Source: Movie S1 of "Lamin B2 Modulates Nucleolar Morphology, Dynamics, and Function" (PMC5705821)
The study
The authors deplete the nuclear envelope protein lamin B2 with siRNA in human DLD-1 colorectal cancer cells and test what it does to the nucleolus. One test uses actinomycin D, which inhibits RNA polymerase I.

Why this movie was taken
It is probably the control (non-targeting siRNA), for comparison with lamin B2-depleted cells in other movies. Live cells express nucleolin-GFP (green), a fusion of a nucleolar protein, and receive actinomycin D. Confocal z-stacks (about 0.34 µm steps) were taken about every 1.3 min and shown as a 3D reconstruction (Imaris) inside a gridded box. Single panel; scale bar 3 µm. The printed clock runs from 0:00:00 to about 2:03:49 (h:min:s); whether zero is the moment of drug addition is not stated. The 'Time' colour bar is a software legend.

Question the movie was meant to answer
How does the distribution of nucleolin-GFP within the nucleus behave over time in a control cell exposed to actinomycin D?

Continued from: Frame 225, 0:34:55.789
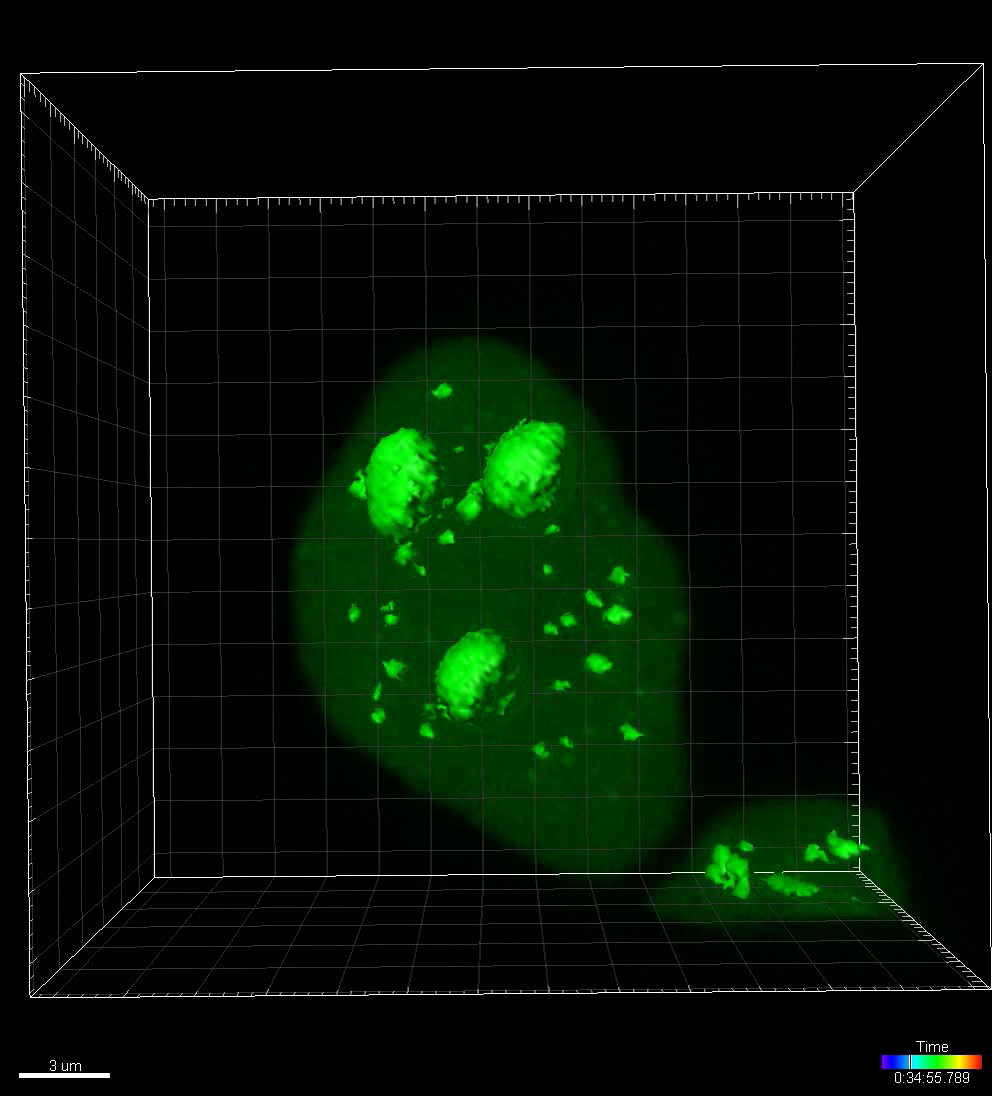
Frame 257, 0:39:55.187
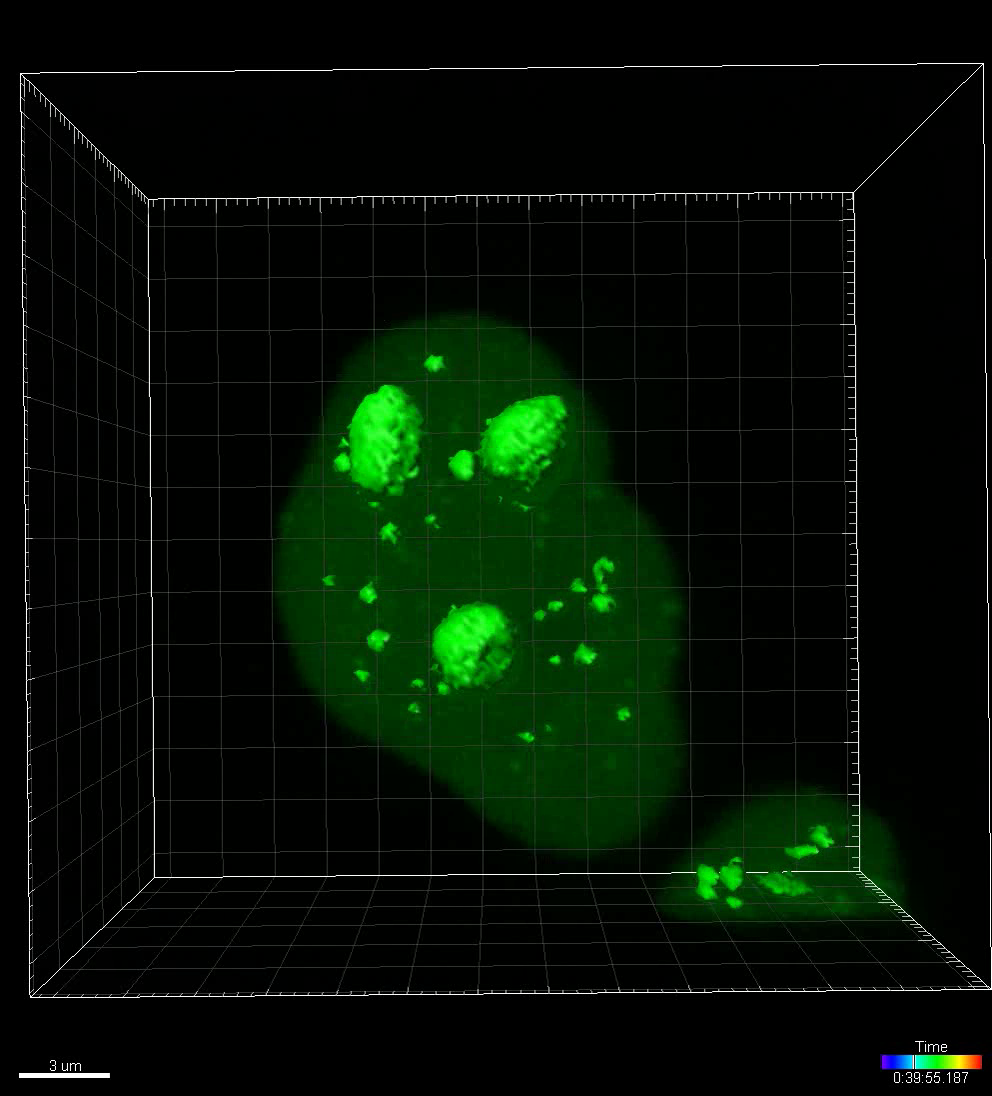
The lower nucleolus is regaining a nearly round outline: its frayed flank fills back in over the interval, leaving a small pit inside the rim. Its earlier asymmetry was therefore not progressive one-sided dispersal. The pit could be a nucleolin-poor cavity or early segregation turned toward the viewer, or simply a dim patch below the rendering threshold. The edge nucleolus meanwhile tapers on its inner face, leaving thin flecks beneath it, so apparent erosion may move between nucleoli as they rotate.

The round companion pulls clear of the edge nucleolus and becomes more compact, which shows that their close approach did not end in fusion.

The whole nucleus drifts back toward its upper pole by about 0.9 µm, lengthening by only about 0.4 µm, and carries its nucleoli 0.9–1.4 µm. The notch hardly changes, while the opposite lower margin becomes slightly concave. Drift with gentle turning, probably cytoskeletal, best explains this. Extranucleolar foci thin further, yet the nucleoplasm does not brighten, so most bright nucleolin remains nucleolar.

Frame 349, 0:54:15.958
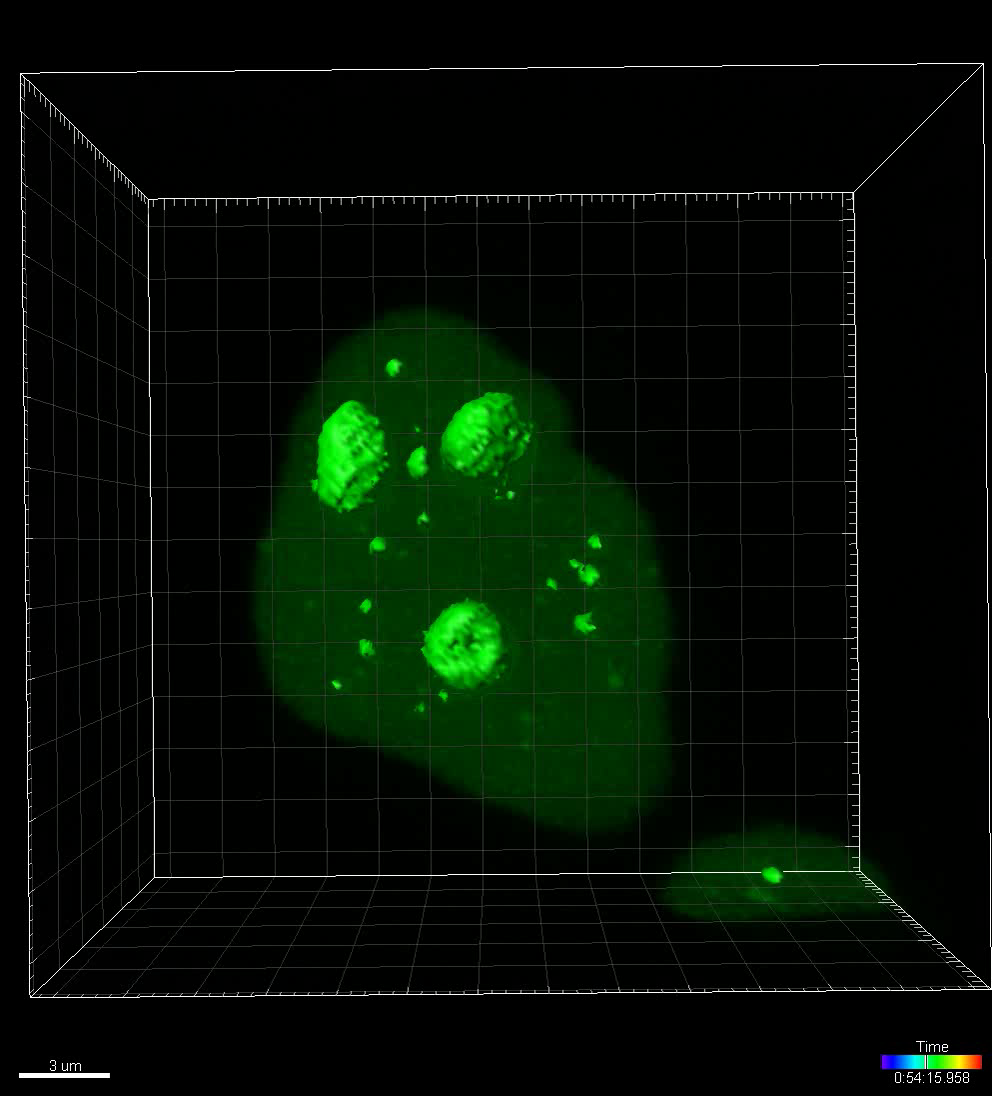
The whole nucleus is turning in the plane of view while nucleolin stays concentrated in the same three nucleoli. Bodies near the upper pole move sideways by about 1.2 µm, foci descend on one flank and rise on the other, and the lower nucleolus near the pivot hardly moves. This coherent turn, probably driven by cytoskeletal forces, carries nucleoli and foci together with little relative rearrangement.

The edge nucleolus becomes shorter and rounder, with fraying on its outer side late on; tilt could explain part of this. The lower nucleolus's pit fills, the body narrows for a time, and it ends round with a small central pit, so the earlier pit was not a stable cavity and segregation remains unproven.

Extranucleolar foci become sparser, and the companion slims but stays separate. Diffuse nucleoplasmic nucleolin dims by about 5% instead of brightening, as bleaching would produce, so weak foci may be slipping below the rendering threshold as well as dispersing. The neighbouring nucleus abruptly loses most bodies as its outline shrinks, probably by moving partly out of the imaged volume.

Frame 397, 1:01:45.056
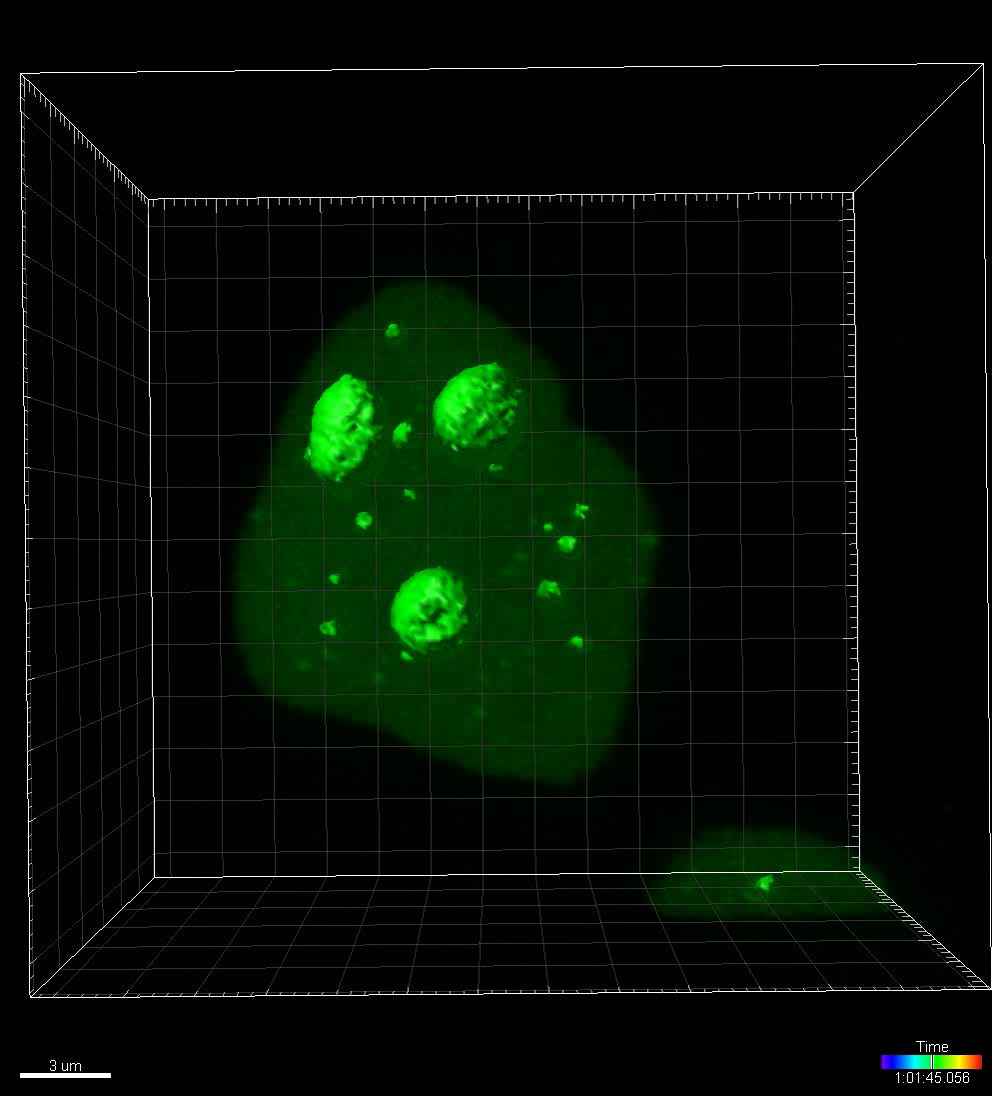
The nucleus is drifting and becoming rounder while nucleolin stays concentrated in its three nucleoli. The upper nucleoli move about 1 µm toward the top pole, whereas the lower one moves about 1.6 µm, partly sideways. The lower pole draws in, and the nucleus shortens by about 1.4 µm along its long axis while widening by about 0.7 µm, so bending or tilt, probably cytoskeletal, accompanies the drift.

Extranucleolar nucleolin foci largely hold their order, but single sites flicker. A focus on the lower flank, on the edge nucleolus's side, that had just dropped to a dim patch is bright again within about a minute and stays so. Meanwhile, small foci near the opposite lower margin disappear, leaving faint patches in the region. Sites of weak nucleolin enrichment therefore cross the rendering threshold in both directions, and a vanished focus need not have dissolved.

The lower nucleolus keeps a pit through the later interval, shifted toward one side and changing shape. A nucleolin-poor region, perhaps early segregation, is plausible but unproven. The companion stays separate. Diffuse nucleoplasmic nucleolin keeps dimming, to about 16% below the start, so there is no sign of a growing released pool, though bleaching could hide a slow one.

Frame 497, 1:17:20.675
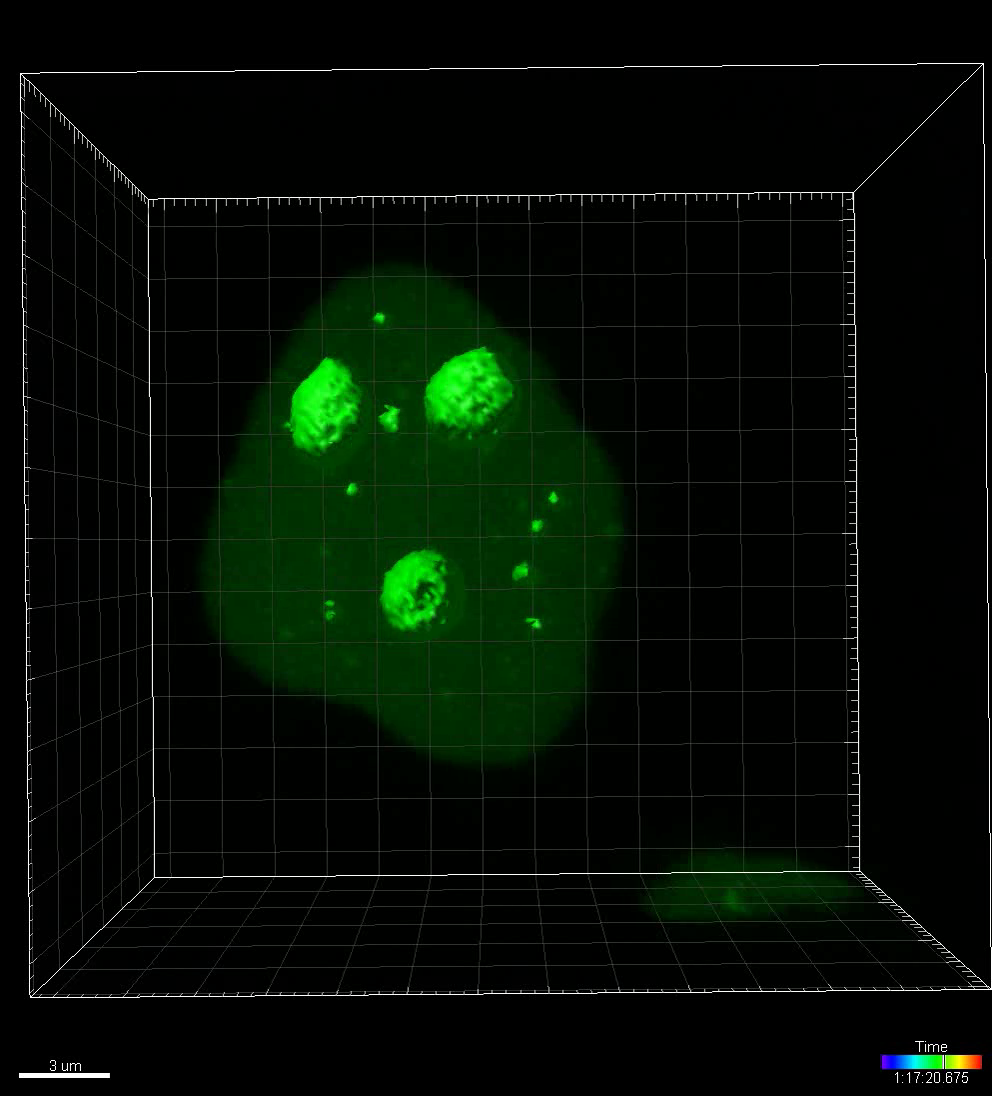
The lower nucleolus shows a nucleolin-poor region on one side through most of the interval. Its pit changes shape, partly fills and reopens toward the flank that carries most of the foci, and ends as an off-centre opening. Beyond the broken rim lies a dim zone that still belongs to the nucleolus: rim and dim zone together span about 3.3 µm, as they did before. The edge nucleolus has a similar dim zone on the same side. The bright surface is therefore receding inside nucleoli of unchanged size, which viewing geometry and dimming below the rendering threshold explain more simply than segregation, in which nucleolar components de-mix after polymerase I stops. The upper nucleoli remain bulky, and the companion stays separate.

The nucleus drifts about 1 µm and its notch smooths out. Foci on the notched flank draw about 0.5–0.9 µm closer to the lower nucleolus while nuclear width barely changes, so the nucleus is probably rolling about its long axis.

Several small foci vanish, some within the first few minutes, while larger ones persist. The nucleoplasm dims by another 5%, so dispersal and bleaching cannot be separated. The neighbouring nucleus loses its last bright body early, probably by leaving the imaged volume.

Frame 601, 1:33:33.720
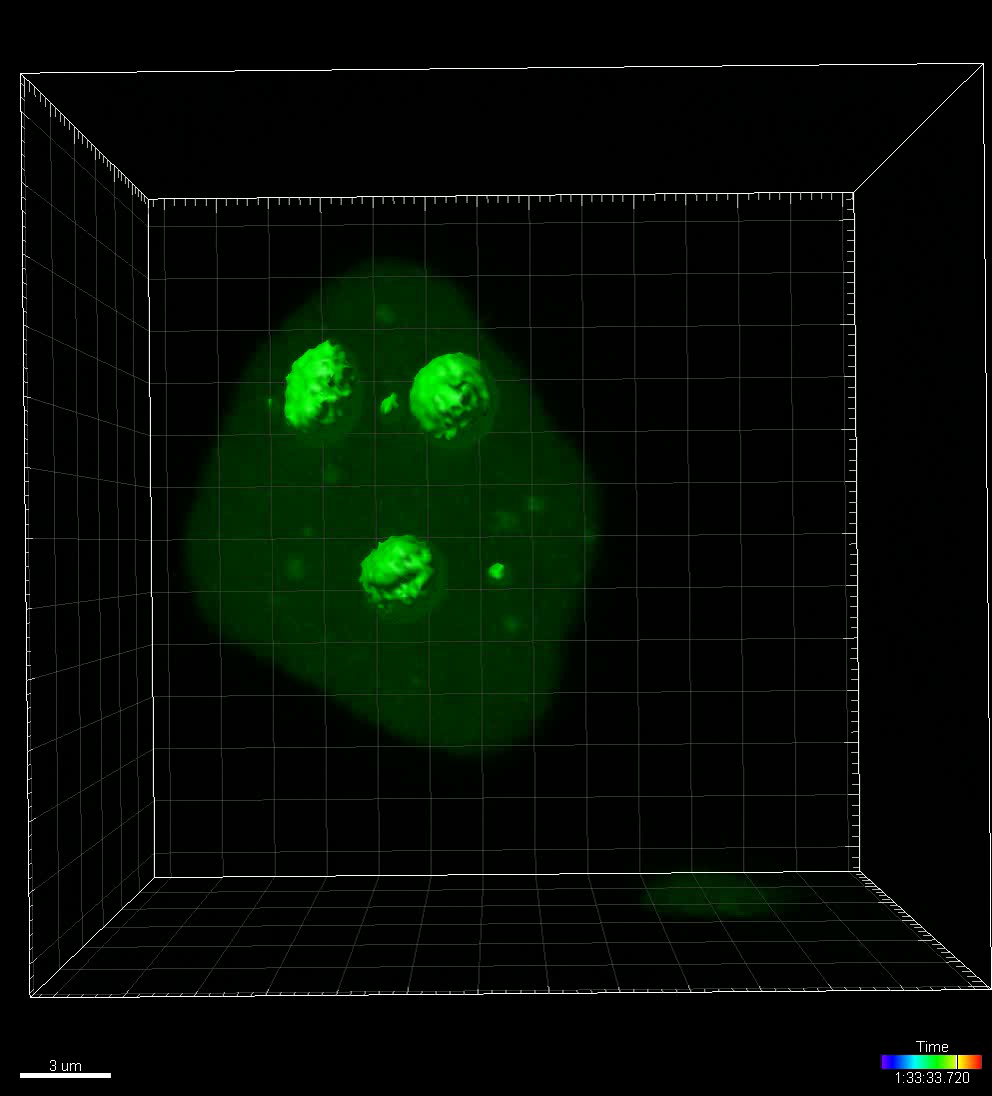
Most of the remaining extranucleolar nucleolin sites are dimming rather than dispersing. Most foci fall below the rendering threshold within the first eight minutes; a few, on the flanks and near the upper nucleolus, return for a minute or two and then fade again. Faint patches stay at matching positions on both flanks and near the upper pole, still roughly 1.3 times as bright as the nucleoplasm around them. Nucleolin therefore still marks these sites, probably bound to RNA or chromatin-associated structures, and their disappearance as bright grains is not evidence of release. The companion and one larger focus beside the lower nucleolus stay bright. The nucleoplasm itself dims by about 6%, to a quarter below its starting level.

The lower nucleolus keeps its open pit at first, then fills in, frays and ends with a shallow slanting groove. All three nucleoli now show dim zones toward the same side. With these included, the lower nucleolus still covers nearly 9 µm², as it did earlier, although its bright surface is under half of that. Gradual bleaching, or another uniform loss of signal, explains the smaller bright surfaces better than nucleolar contraction. The edge nucleolus becomes rounder, while the nucleus drifts about 0.7 µm and its nucleoli keep their arrangement.

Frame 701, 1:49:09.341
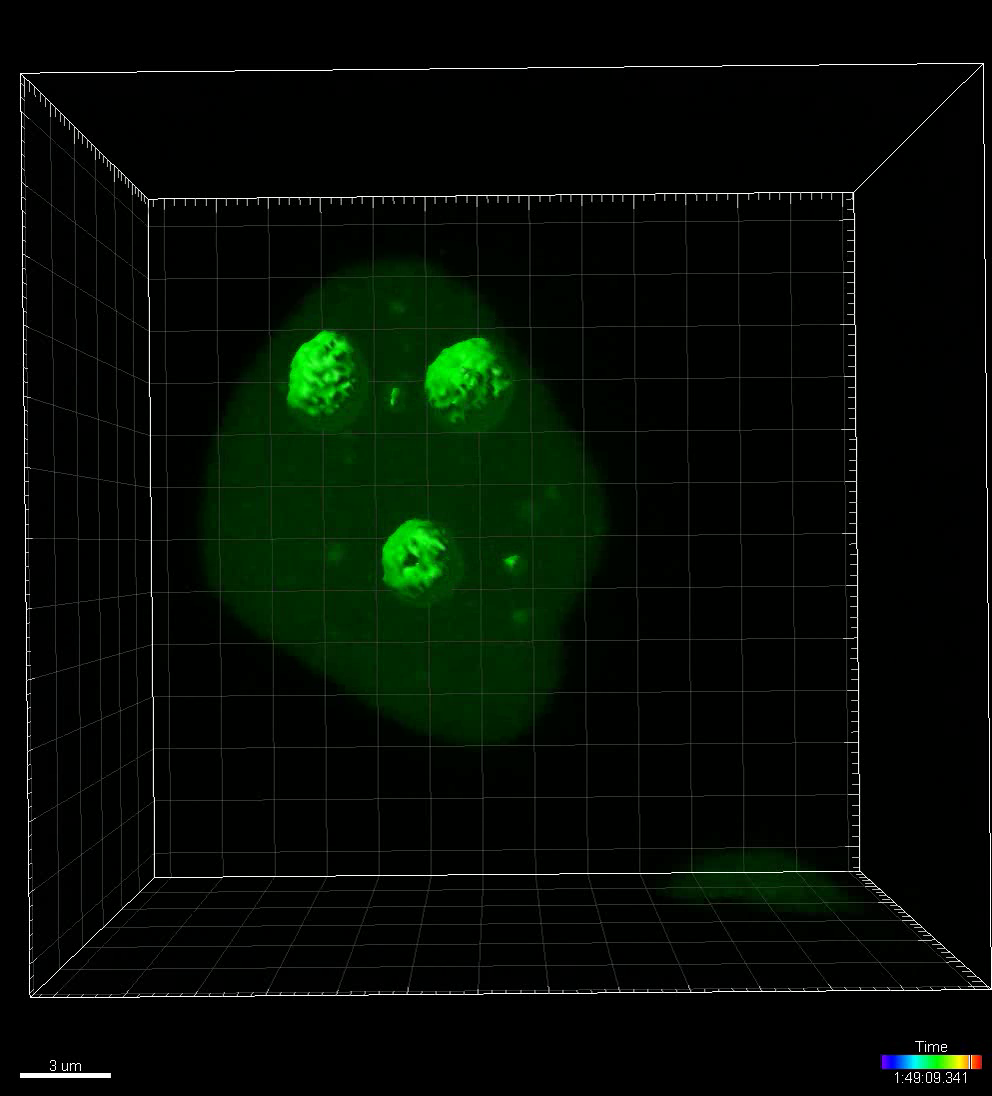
The cell still holds its nucleolin in the same three nucleoli, plus weak extranucleolar sites that persist. A focus on the far side of the lower nucleolus from the lasting bright grain brightens twice, each time fading within minutes, yet a dim patch remains. This supports slight intensity changes around the rendering threshold over repeated assembly and dissolution. The bright part of the companion shrinks to a sliver without fusing. The nucleoplasm dims by a further 5%, so large-scale nucleolin release is still not evident.

The lower nucleolus's pit opens, nearly fills and reopens, ending as a central hole. Its bright surface is slightly smaller, but surface plus surrounding dim zone still spans roughly 3.2 µm, so dimming probably explains more than contraction. A nucleolin-poor interior remains possible, but segregation is unproven. The edge nucleolus becomes oblique again, so its earlier rounding was not a lasting change.

The nucleoli shift about 0.5–0.8 µm, broadly keeping their arrangement, while a notch about 0.5 µm deep forms in the lower flank with little change in nuclear length. Continued nuclear bending or turning, probably cytoskeletal, would explain this.

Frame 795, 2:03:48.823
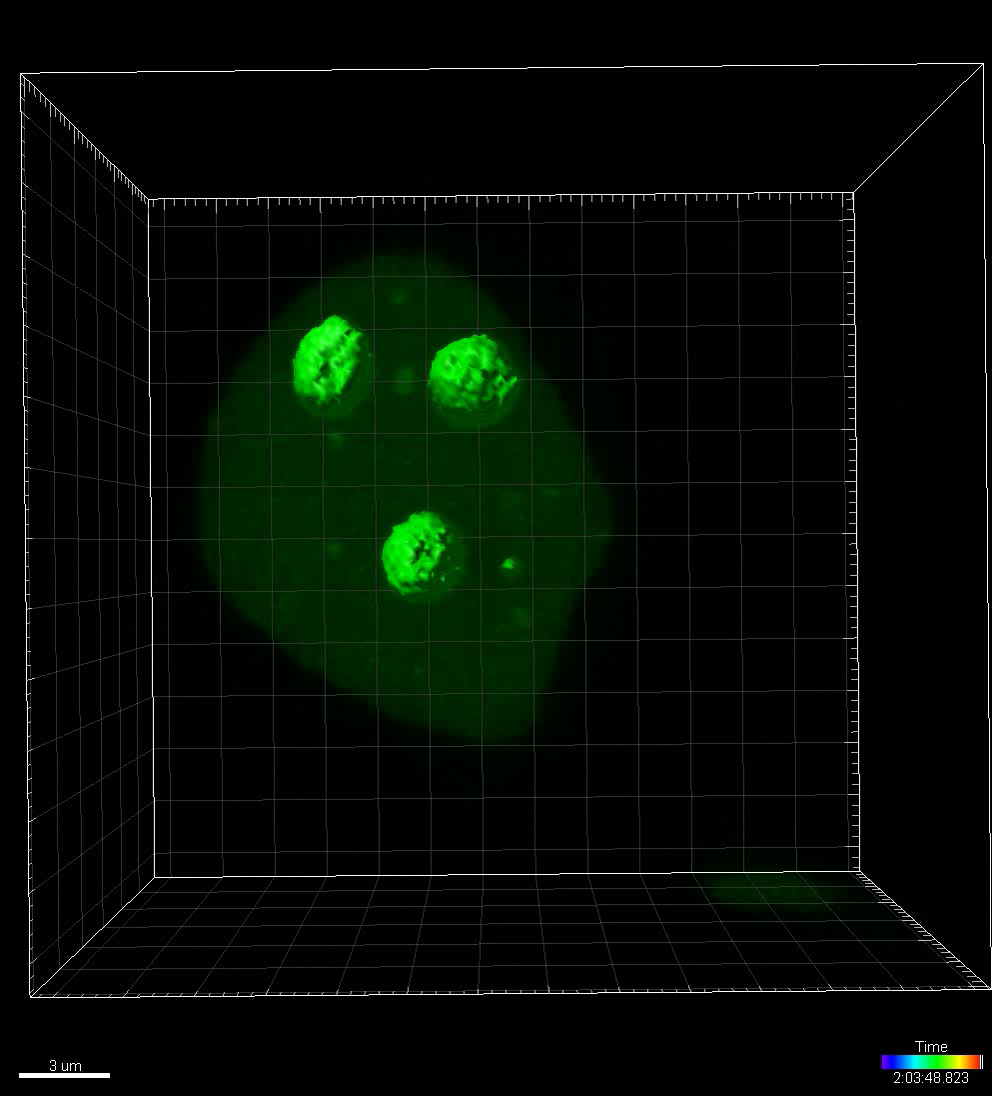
The cell ends the two hours with most of its bright nucleolin still in the same three nucleoli. The companion beside the edge nucleolus stays a small bright grain until the final minute, then drops below the rendering threshold, leaving a dim round patch about 0.8 µm wide. The patch is wider than the grain was, so the body has dimmed more than it has shrunk, and it never visibly fused.

The upper nucleolus near the envelope shows a central hole early, fills, then ends with a slanting edge and a small pit, while the lower one's pit narrows and shifts. Such short-lived openings in different nucleoli favour threshold fluctuations or changing tilt over stable segregation, though nucleolin-poor interiors remain possible. With their dim zones included, the nucleoli still cover about 9–10 µm² each, and the faint extranucleolar patches keep most of their contrast, at about 1.2–1.3 times the nucleoplasm.

The nucleoli move only about 0.2–0.5 µm as the lower-flank notch relaxes and leaves an angular margin, so gentle bending continues. The nucleoplasm ends about a third dimmer than at the start. Because nucleoli, patches and nucleoplasm fade together, bleaching is the likeliest cause. Large-scale nucleolin release is not evident under actinomycin D here, but bleaching could mask slow leakage.

